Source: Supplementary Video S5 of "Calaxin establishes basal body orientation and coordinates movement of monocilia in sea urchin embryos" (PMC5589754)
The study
Ectodermal cells of the embryo of the sea urchin Hemicentrotus pulcherrimus each carry a single motile cilium. The authors ask what calaxin, a calcium sensor protein associated with outer arm dynein, does in these cilia, using morpholino knockdown, and they record embryo swimming and the beating of individual cilia.

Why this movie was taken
It is the normal (control) recording for comparison with calaxin morphants of the same age. It shows normal embryos 24 hours after fertilization, in seawater in a 35-mm plastic dish coated with BSA, filmed through a low-power binocular microscope with a digital camera. Controls in the knockdown experiments were injected with 24% glycerol; the caption says only "normal", so whether these embryos were injected is unsure. Single panel, no fluorescent marker; the embryos look bright on a dark background, as in dark-field imaging. The movie plays at real time. No clock or scale bar is visible in the supplied frames, and the frame interval is not stated.

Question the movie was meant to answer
How do normal embryos of this age move through the dish, in terms of path, speed and rotation?

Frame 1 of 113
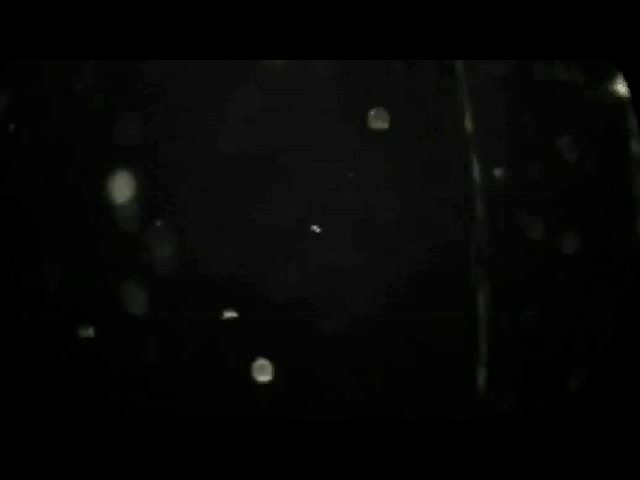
Each sea urchin embryo here is a hollow ball of ectodermal cells, and each cell carries one motile cilium. At 24 hours this species is usually around the mesenchyme blastula to early gastrula stage, already hatched and swimming. Outer arm dyneins slide the microtubule doublets of each axoneme, bending the cilium and pushing water over the surface. At this small scale viscosity dominates, so swimming needs continuous beating, with strokes aligned across the epithelium. In sea urchin blastulae generally, slightly oblique beating drives the embryo animal pole first while spinning it about the animal-vegetal axis. Calaxin binds calcium and associates with outer arm dynein, so it could tune the beat. These normal embryos set the baseline of path, speed and rotation for judging the morphants.

Two compact, rounded embryos lie in focus and well apart, while paler, blurred bodies probably include embryos at other depths, as expected if some swim up in the water. The small irregular specks are more likely debris, and the long streak a dish scratch or fibre. Individual cilia are not resolved, so beating must be inferred from whole-embryo movement. One still frame cannot show who is swimming or spinning; displacement against the fixed streak will test that.

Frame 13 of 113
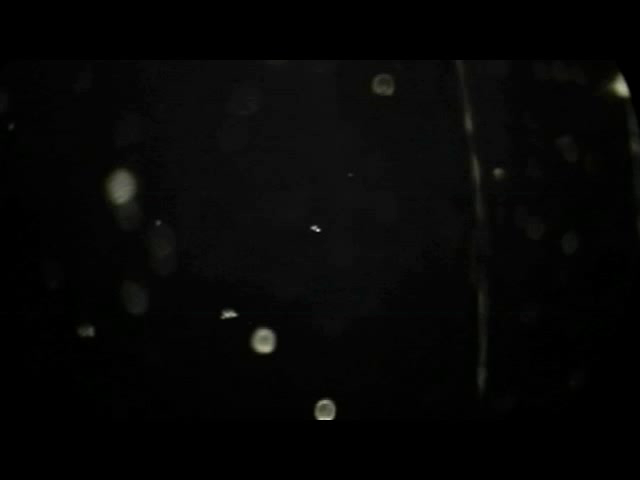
The embryos are swimming: each moves forward smoothly and almost straight, as expected if cilia across the ectoderm beat continuously and push water rearward together. In 12 frames one in-focus embryo advances about 1.3 body diameters and the other, uppermost one about 1.5, with similar small steps throughout, and a third enters behind them. Without continued thrust, viscosity would stop them almost at once, so the steady glide argues against pauses in beating. The streak and specks stay put, ruling out camera drift.

All three head the same way. A shared directional cue or a gentle water current could align or carry them, and specks resting on the dish would not reveal a current. Spinning is not established: the rounder, ring-like outlines could reflect turning or a change of focus. The blurred bodies hold position, so my earlier suggestion that some are swimming embryos now looks less likely.

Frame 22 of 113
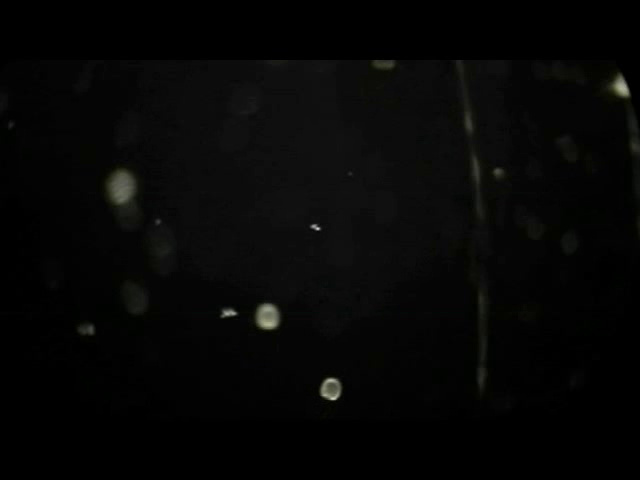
The embryos keep swimming without a break, so ciliary thrust across each ectoderm appears sustained. The two lower embryos each advance about one body diameter in nine frames, close to their earlier pace and with no visible stop or reversal, while the uppermost, travelling slightly faster, is leaving the field. Their paths stay nearly straight but are not identical: the lowest embryo veers most, the central one less, and the uppermost only slightly to the same side.

The small specks creep the same way, at well under a tenth of the embryos' speed, while the streak and blurred bodies stay still. If the specks are suspended, a weak current may contribute, so my earlier reading that they stay put needs softening; active swimming remains the likelier main drive.

The lowest embryo's bright rim changes pattern as it moves, which would fit its body wall turning past the light. Without one landmark to follow around the surface, neither spin rate nor axis can be read.

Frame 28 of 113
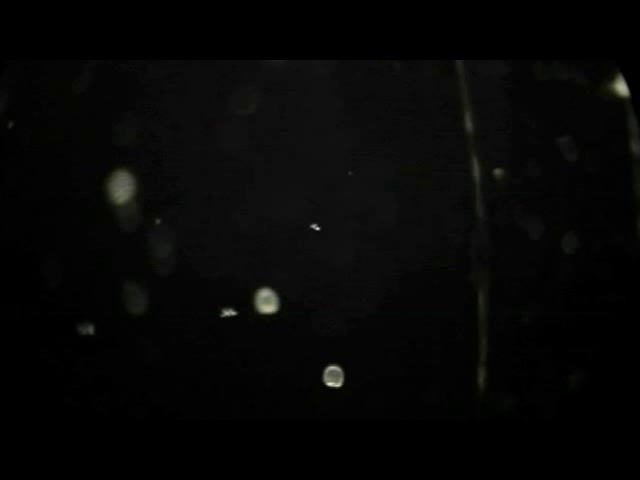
The embryos keep swimming under steady ciliary thrust. Both remaining embryos advance a little over half a body diameter in six frames, in even steps and close to their earlier pace, while the uppermost has left the field. The central embryo now drifts slightly to one side and the lower one to the other, whereas the specks barely move. I therefore lean further toward self-propulsion, because a uniform current would not make their paths diverge, though their shared heading remains unexplained.

Both embryos now show a rounded leading end and a flatter trailing side, clearest in the lower one. Around this age the vegetal plate flattens before gastrulation, so the flat side is probably vegetal, which would fit animal-pole-first swimming; lighting could also shape this outline. The lower embryo's flat side shifts from oblique to nearly square to its path as its rim pattern changes. That suggests a small wobble or part of a spin about a tilted axis, but no complete turn can be followed.

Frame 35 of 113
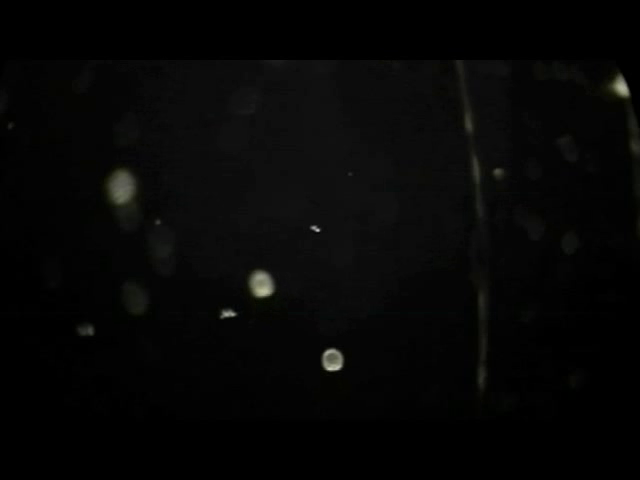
Cilia across each ectoderm keep pushing steadily. Over seven frames both embryos advance about 0.7 to 0.8 of a body diameter, in even steps at nearly the same pace as before. The specks now slip slightly backward relative to the fixed streak, opposite to the embryos. This reverses the creep I described earlier and argues further against a current carrying the embryos, at least at the specks' depth.

The central embryo veers gradually to one side, and its long axis tilts the same way while its flatter end stays behind. Body and path turning together suggest that thrust is fixed relative to the embryo's own axis, probably animal-vegetal, so a small tilt redirects swimming.

The lower embryo runs almost straight. Its flat rear edge goes from bright and nearly square to its path to dimmer and tilted, leaving a rounder outline. Rolling with a slight wobble would fit, but without a traceable surface mark, neither a full turn nor a spin rate can be established.

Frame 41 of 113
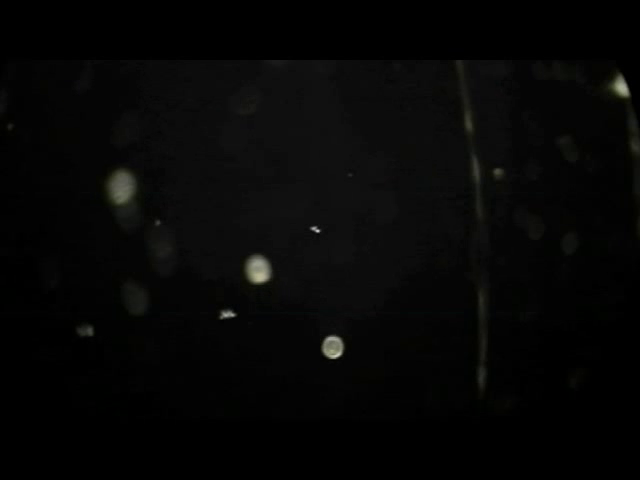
The cilia keep up an even thrust. Over six frames the central embryo advances a little over 0.6 of a body diameter and the lower one about 0.6, in small regular steps with no stop or reversal. The specks again slip very slightly backward, so a current at their depth still does not explain this progress.

The central embryo keeps veering to the same side, with its bright, flatter end trailing. Its outline softens and its darker centre fills in while the lower embryo stays sharp, so it is probably also changing depth. If so, this flat view underestimates its speed and curvature.

The lower embryo holds an almost straight course. Its trailing edge becomes squarer and brighter midway, then rounds again, with an inner contour visible. That return of the flat view fits a repeated wobble or roll, although changing light could mimic it. The dim centre is probably blastocoel inside the brighter cell wall. No surface mark can be followed around, so spin remains unmeasured.

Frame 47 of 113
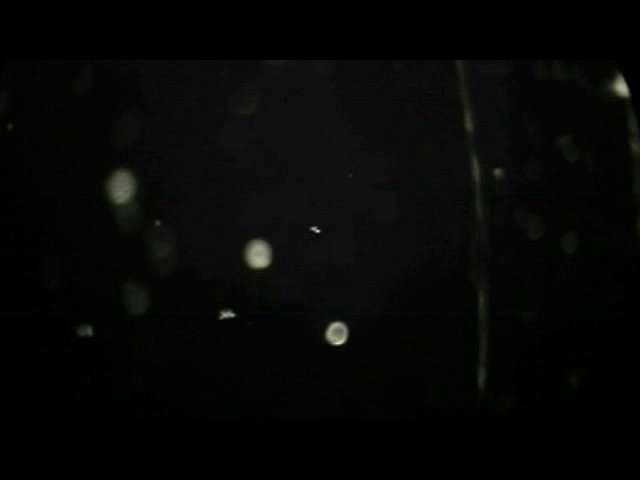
Ciliary thrust stays even while both embryos change heading. Over six frames each advances between 0.6 and 0.7 of a body diameter, in regular steps with no pause.

The central embryo stops veering and runs straight. Its long axis, tilted at the start, comes upright along its path, with the bright, flatter end still trailing. The lower embryo, nearly straight before, now veers gently as its body leans the same way. Body and path thus realign together in both embryos, which supports thrust fixed to the embryo's own axis.

A shallow helix could explain this: in ciliated swimmers generally, spin combined with slightly off-axis thrust gives a path that weaves when seen flat. The lower embryo's veer fits, because it repeats, after a straighter run, the veer to the same side it made around frames 15–24. Separate small steering changes remain possible until the repeat proves regular.

The lower embryo's inner contour shifts off-centre and its bright rim changes side, consistent with tilting or rolling. The central embryo stays soft-edged, so it is probably still off the focal plane.

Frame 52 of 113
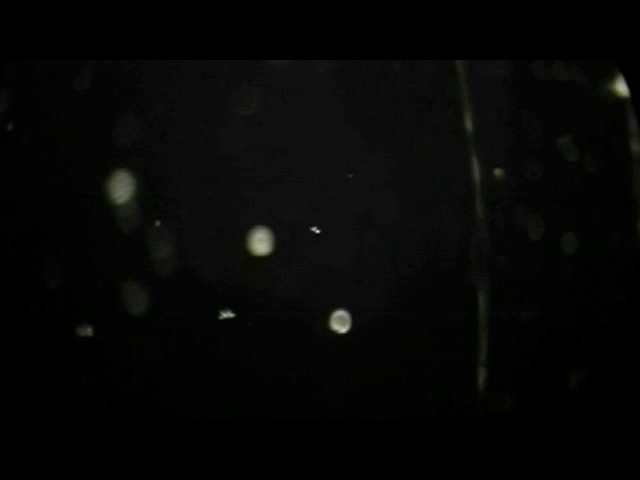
Cilia across both ectoderms keep up an unbroken thrust. Over five frames each embryo advances a little over half a body diameter, in even steps that match their earlier pace. The specks barely move, so flow at their depth still explains little of this progress.

Both headings now lean gently to the same side. The lower embryo continues its veer, its body slightly elongated along the path. The central embryo, which had straightened, drifts again with its flatter end behind, so its straight run was brief. This is a return swing: it drifted this way early on, veered back around frames 25–43, and now drifts this way again, as a shallow helix seen from the side would. Because the two paths are nearly parallel here, this interval adds nothing to my earlier argument from divergence.

The lower embryo's bright rear crescent fades and the brightness redistributes around its rim. It showed a similar oblique rear and off-centre ring during its earlier veer, roughly 28 frames before, so the same side of a rolling body is probably coming round again. The central embryo remains soft-edged. No mark crosses the face of either embryo, so the sense of any spin cannot be read.

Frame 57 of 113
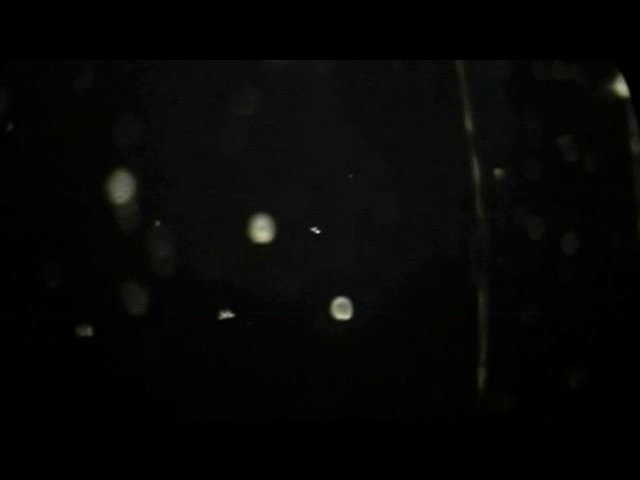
Cilia on both embryos keep up a steady forward push, and the lower embryo has now completed a full weave. Over five frames each advances a little over half a body diameter in small regular steps, with no pause or reversal, while the specks stay essentially still. The lower embryo's slight lean is easing as it reaches the end of its second sideways swing, about 28 frames after the first ended. The swings are only about a fifth of a body diameter wide, so the path still looks nearly straight.

In the lower embryo the rear edge flattens again, and the outline goes from rounded to squarer with the flat side slightly oblique to its path. The same square-backed view appeared near frame 29, so body view and path repeat with the same interval. That is what a lopsided body spinning about an axis close to its path would show, once per turn of a shallow helix, and it gives about one turn in 28 frames. A single change of shape would not repeat in step with the path. No mark is followed across the face, so the sense of rotation stays unknown. The central embryo keeps its flatter, brighter end behind and remains soft-edged.

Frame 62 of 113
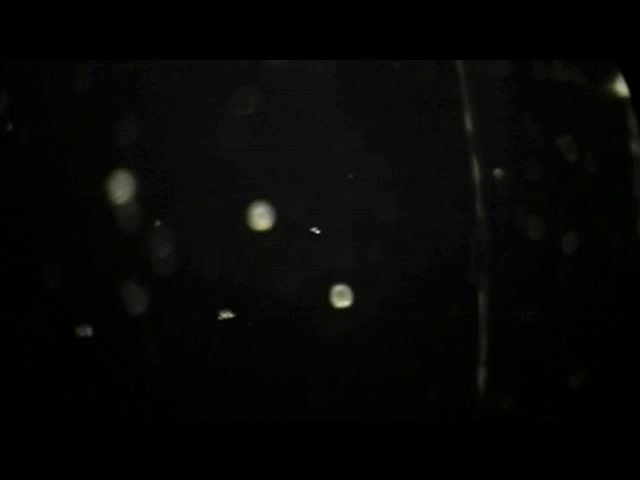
Ciliary thrust stays steady and well balanced around each ectoderm. Over five frames each embryo advances a little over half a body diameter in near-equal steps, on nearly straight, parallel paths. Neither veers noticeably, because both are near a turning point of their weave. The central embryo is at the end of a sideways swing that it last ended near frame 24, which gives a cycle of about 36 frames against 28 for the lower one. A common current or dish movement would impose one rhythm on both, so each probably weaves through its own spin.

The lower embryo's flat rear edge swings from slightly oblique to nearly square across its path and brightens along its length, while its course hardly changes. It looked much the same near frames 30–33, as expected from a steady roll about an axis close to the swimming direction, though changing light could contribute. The central embryo keeps its brighter end trailing, with only faint internal shifts. The sense of rotation cannot be read.

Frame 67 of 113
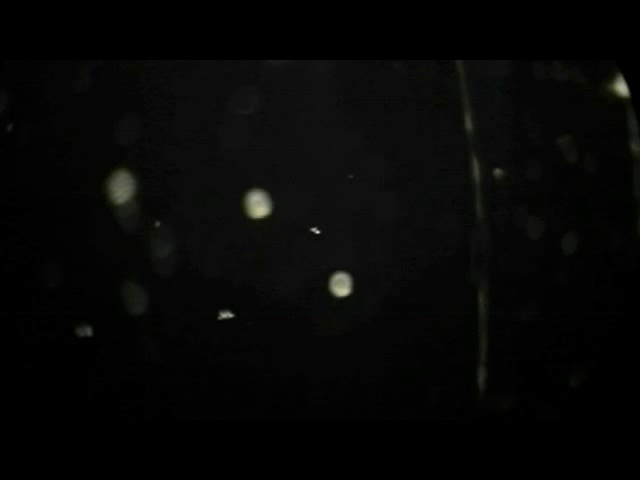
Ciliary thrust stays steady, and the central embryo begins its next return swing while the lower one runs straight. Over five frames each covers about 0.55 of a body diameter in small, even steps. The central embryo's path bends gently away from the lower embryo's, and its body leans the same way with the brighter end still trailing. Body and path thus tilt together once more, as expected if thrust is fixed to the embryo's own axis. The divergence, with the specks still, again argues against a uniform current carrying both.

This bend starts about 36 frames after the central embryo's previous bend to the same side began, and the body tilt repeats with it. The regular return favours a shallow helix, about one turn in 36 frames, over chance imbalances in beating. Each turn carries it forward about four body diameters, while the path swings sideways by only about 0.3 of one.

The lower embryo's bright rear edge dims and its outline rounds without a change in course, as it did near frames 35–39, so its roll continues in step. The sense of spin is still unknown.

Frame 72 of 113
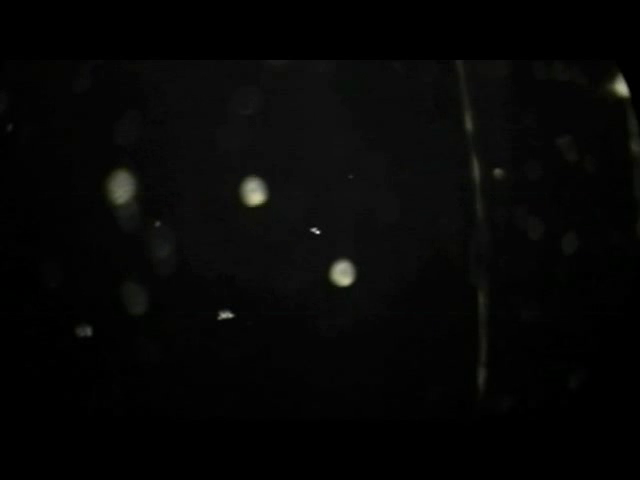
Cilia keep driving both embryos without a break, and the two paths now spread apart. Over five frames each embryo advances a little over half a body diameter in even steps. The central one continues the bend it had begun, its body leaning along the new heading with the brighter, flatter end behind. The lower one, straight before, starts to drift the opposite way, about 28 frames after its last swing to that side began. The two weaves run at different rates, so they pass in and out of step; with the specks still, this favours each embryo steering by its own thrust.

The lower embryo's outline becomes rounder, broader and softer, and its darker centre partly fills in. It is probably leaving the focal plane, perhaps with its axis tilting toward or away from the viewer as it rolls. The blur widens its outline but does not slow it: measured against the size it had in focus, the pace stays near 0.11 body diameter per frame, as early in the movie. The cilia therefore show no sign of weakening.

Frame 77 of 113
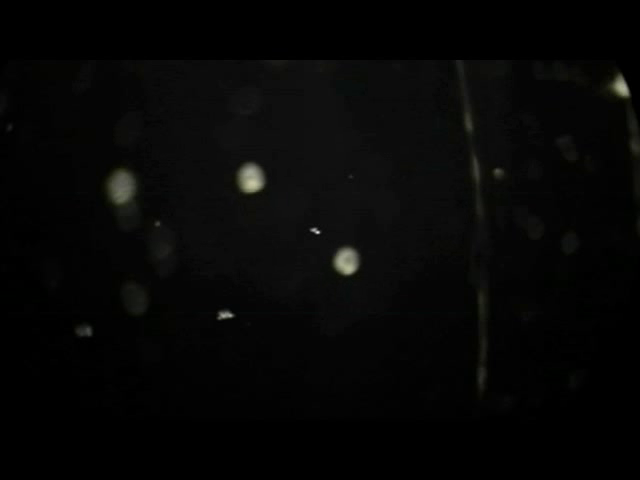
Ciliary thrust stays even, and each embryo keeps the slightly different heading it had taken. Over five frames both advance a little over half a body diameter in regular steps, the same pace as before, so the beat is not weakening. The paths continue to spread while the specks stay still, as the central embryo nears the end of its swing to one side and the lower one is midway through its swing to the other.

The lower embryo stays nearly round without its flat rear edge, and a small dark spot sharpens just off its centre within a brighter ring. Its blastocoel also looked off-centre near frame 49, about 28 frames earlier and at the same point of the weave. The spot is therefore probably the blastocoel seen obliquely once per roll, with the axis tilted toward or away from the viewer. Its return means that loss of focus alone does not explain the earlier filled-in centre. The spot shifts too little to show which way the body turns. The central embryo keeps its bright, flatter end trailing.

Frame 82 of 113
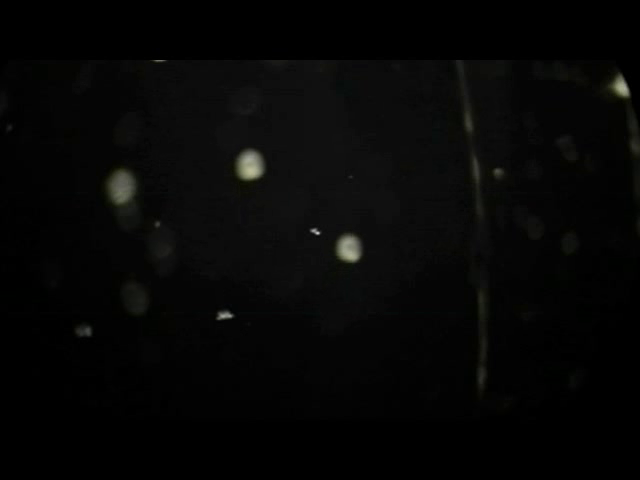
Cilia on both embryos keep up an unbroken, even thrust: each advances nearly 0.6 of a body diameter over five frames, unchanged from earlier. The central embryo's bend has relaxed into a nearly straight run, its brighter, flatter end still behind, about 36 frames after it last did the same. The lower one keeps drifting gently away from it, though that swing is ending.

The lower embryo's central dark spot softens as a flatter, brighter rear edge returns, slightly oblique to its path, as it did near frame 54. The tilt seen before was therefore probably one phase of its roll, although focus and lighting could contribute. The sense of rotation still cannot be read.

A bright sliver now appears and widens at the field edge the embryos are heading toward. It may be another embryo swimming in from outside. If it comes toward them, a shared directional cue or common current becomes less likely, but too little is visible to identify it or its heading.

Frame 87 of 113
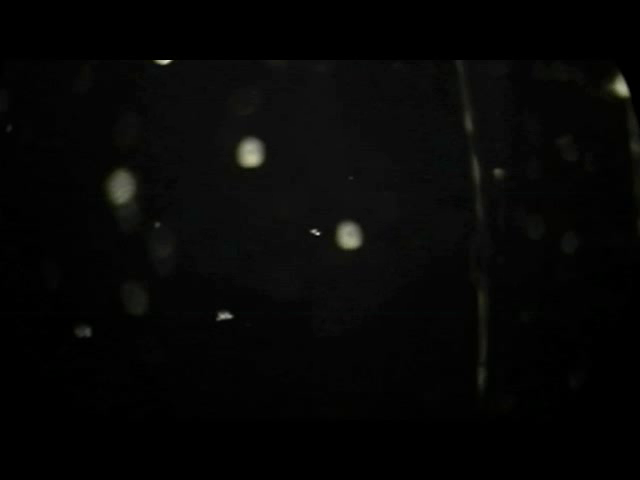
Cilia on both embryos keep pushing evenly: each advances a little over half a body diameter in five frames, in small steps without a pause. The lower embryo has stopped drifting sideways, so the two paths run nearly straight and parallel again. Its veer relaxed without any break in forward swimming and on schedule, its third swing ending about 28 frames after the second, as a steady shallow helix predicts.

The lower embryo's flat rear edge swings from oblique to nearly square across its path, and the dark spot then sharpens inside the body while that edge is still visible. The square-backed view has now come round near frames 30, 58 and 86, matching the weave, which supports one spin per turn of the helix. The spot does not require an end-on view; a modest roll or tilt could reveal it.

The bright body at the field edge ahead enlarges inward and shifts slightly sideways. If it is an embryo, it is entering against the others' heading, which weakens the case for one shared cue or current, but most of it remains hidden.

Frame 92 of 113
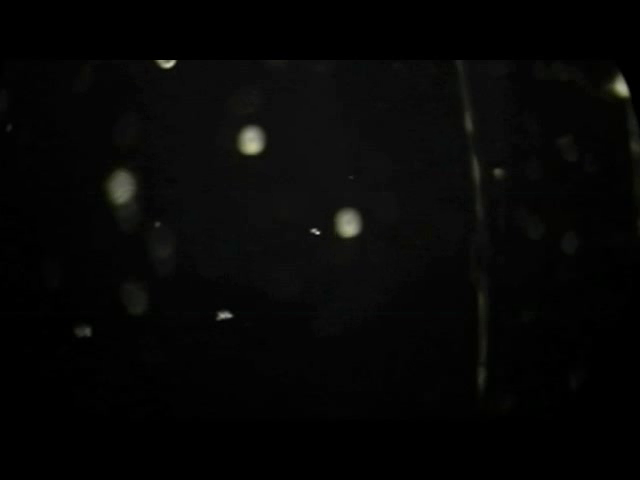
Cilia on both tracked embryos keep delivering steady thrust: each advances a little over half a body diameter in five frames, in even steps along nearly straight, parallel paths. The projected pace is the same as at the start, with no sign of the beat failing.

The body entering from ahead now shows a bright curved rim around a darker interior, so it is very probably another embryo, its ectoderm enclosing the blastocoel. It edges inward and sideways, against the other two, at under half their projected speed. A uniform current carrying every embryo is hard to reconcile with this, and a cue imposing one heading on all looks less likely. Its slowness could reflect a steep climb or descent, or a turn; too little is visible to choose.

The lower embryo's outline rounds as its flat rear edge becomes less distinct, while its dark spot persists. The same rounding followed the square-backed view about 28 frames earlier, so the body is probably rolling on without steering.

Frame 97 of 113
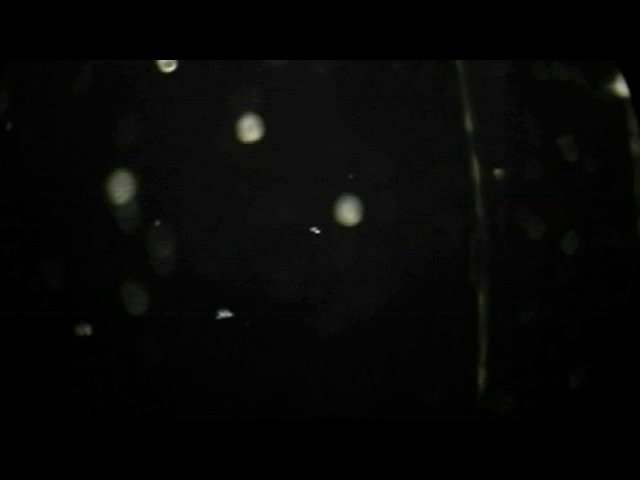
Cilia on both tracked embryos sustain their thrust, each carrying its embryo a little over half a body diameter in five frames, with no pause. The central embryo begins a gentle veer away from the lower one, and its bright, flat rear edge tilts from square to oblique as the body leans into the new heading. This is its third such bend; they begin about 36 frames apart, near frames 24, 60 and 96, so a shallow helix explains them better than passing imbalances in beating. The lower embryo runs straight between its own swings.

The lower embryo's dark spot fades and its interior evens out without any change of course, probably from continued rolling together with a shift in depth. The direction of roll cannot be seen.

The third embryo shows more of its bright wall as it edges in against the others, at roughly a third of their projected speed. The specks creep slightly the other way, about a tenth as fast as the tracked embryos, so a weak flow may add a little to their progress and hold the newcomer back, but it cannot explain the newcomer's opposite motion.

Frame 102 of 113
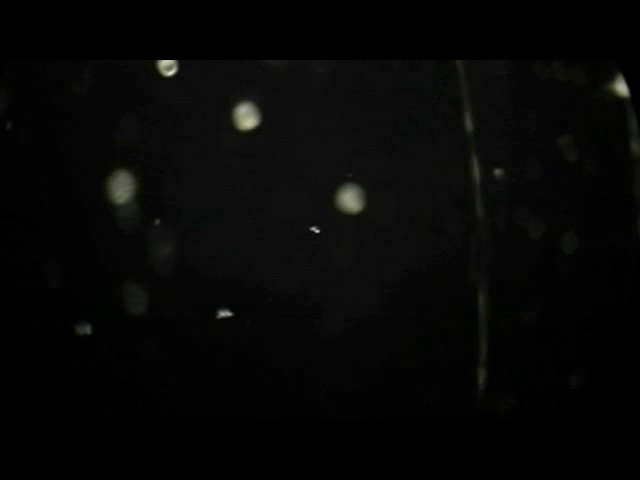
Cilia on both tracked embryos keep up an even thrust, but the two now steer apart. Each advances a little over half a body diameter in five frames, without a pause. The central embryo continues the veer it had begun, its bright rear edge staying oblique to its path. The lower one, straight before, starts its fourth swing the opposite way, and its rear edge tilts as its body leans into the new heading. The specks barely creep, so this divergence again points to each embryo's own thrust, each weave keeping its own rhythm.

The lower embryo also shortens slightly along its path and becomes rounder as its rear brightness dims, probably through a tilt or roll. Faint internal markings show more clearly in the central embryo but shift too little to show which way it turns.

The third embryo's bright wall and dark blastocoel come further into view as it inches against the others at roughly a third of their projected speed. That persistent opposition still weighs against one uniform current carrying all three.

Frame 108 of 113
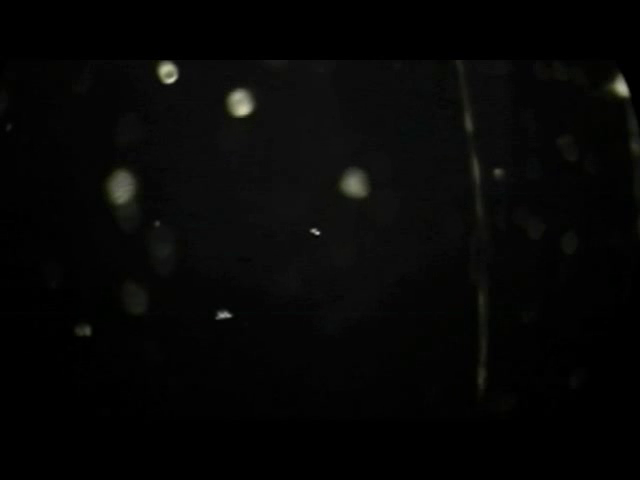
Cilia on the third embryo are clearly driving it against the other two, now that nearly its whole body is in view. Its ectoderm forms a bright ring around an off-centre dark interior, probably the blastocoel. Over six frames it advances at roughly half the tracked embryos' projected speed, faster than the third I estimated before. The specks, which had been creeping the other way, now slip with it at about a quarter of its rate. A weak back-and-forth flow could therefore explain much of its quickening, though not its opposite heading; a flatter path could also contribute. A single heading imposed on every embryo is therefore unlikely.

The two tracked embryos each cover a little over 0.6 of a body diameter without a pause and keep steering apart, each on its own swing. The lower one regains a rounded front and an oblique flat rear as it dims and stays soft-edged, which fits its continuing roll, probably with a change of depth. Faint markings shift inside the central embryo, but too little to give the direction of its spin.

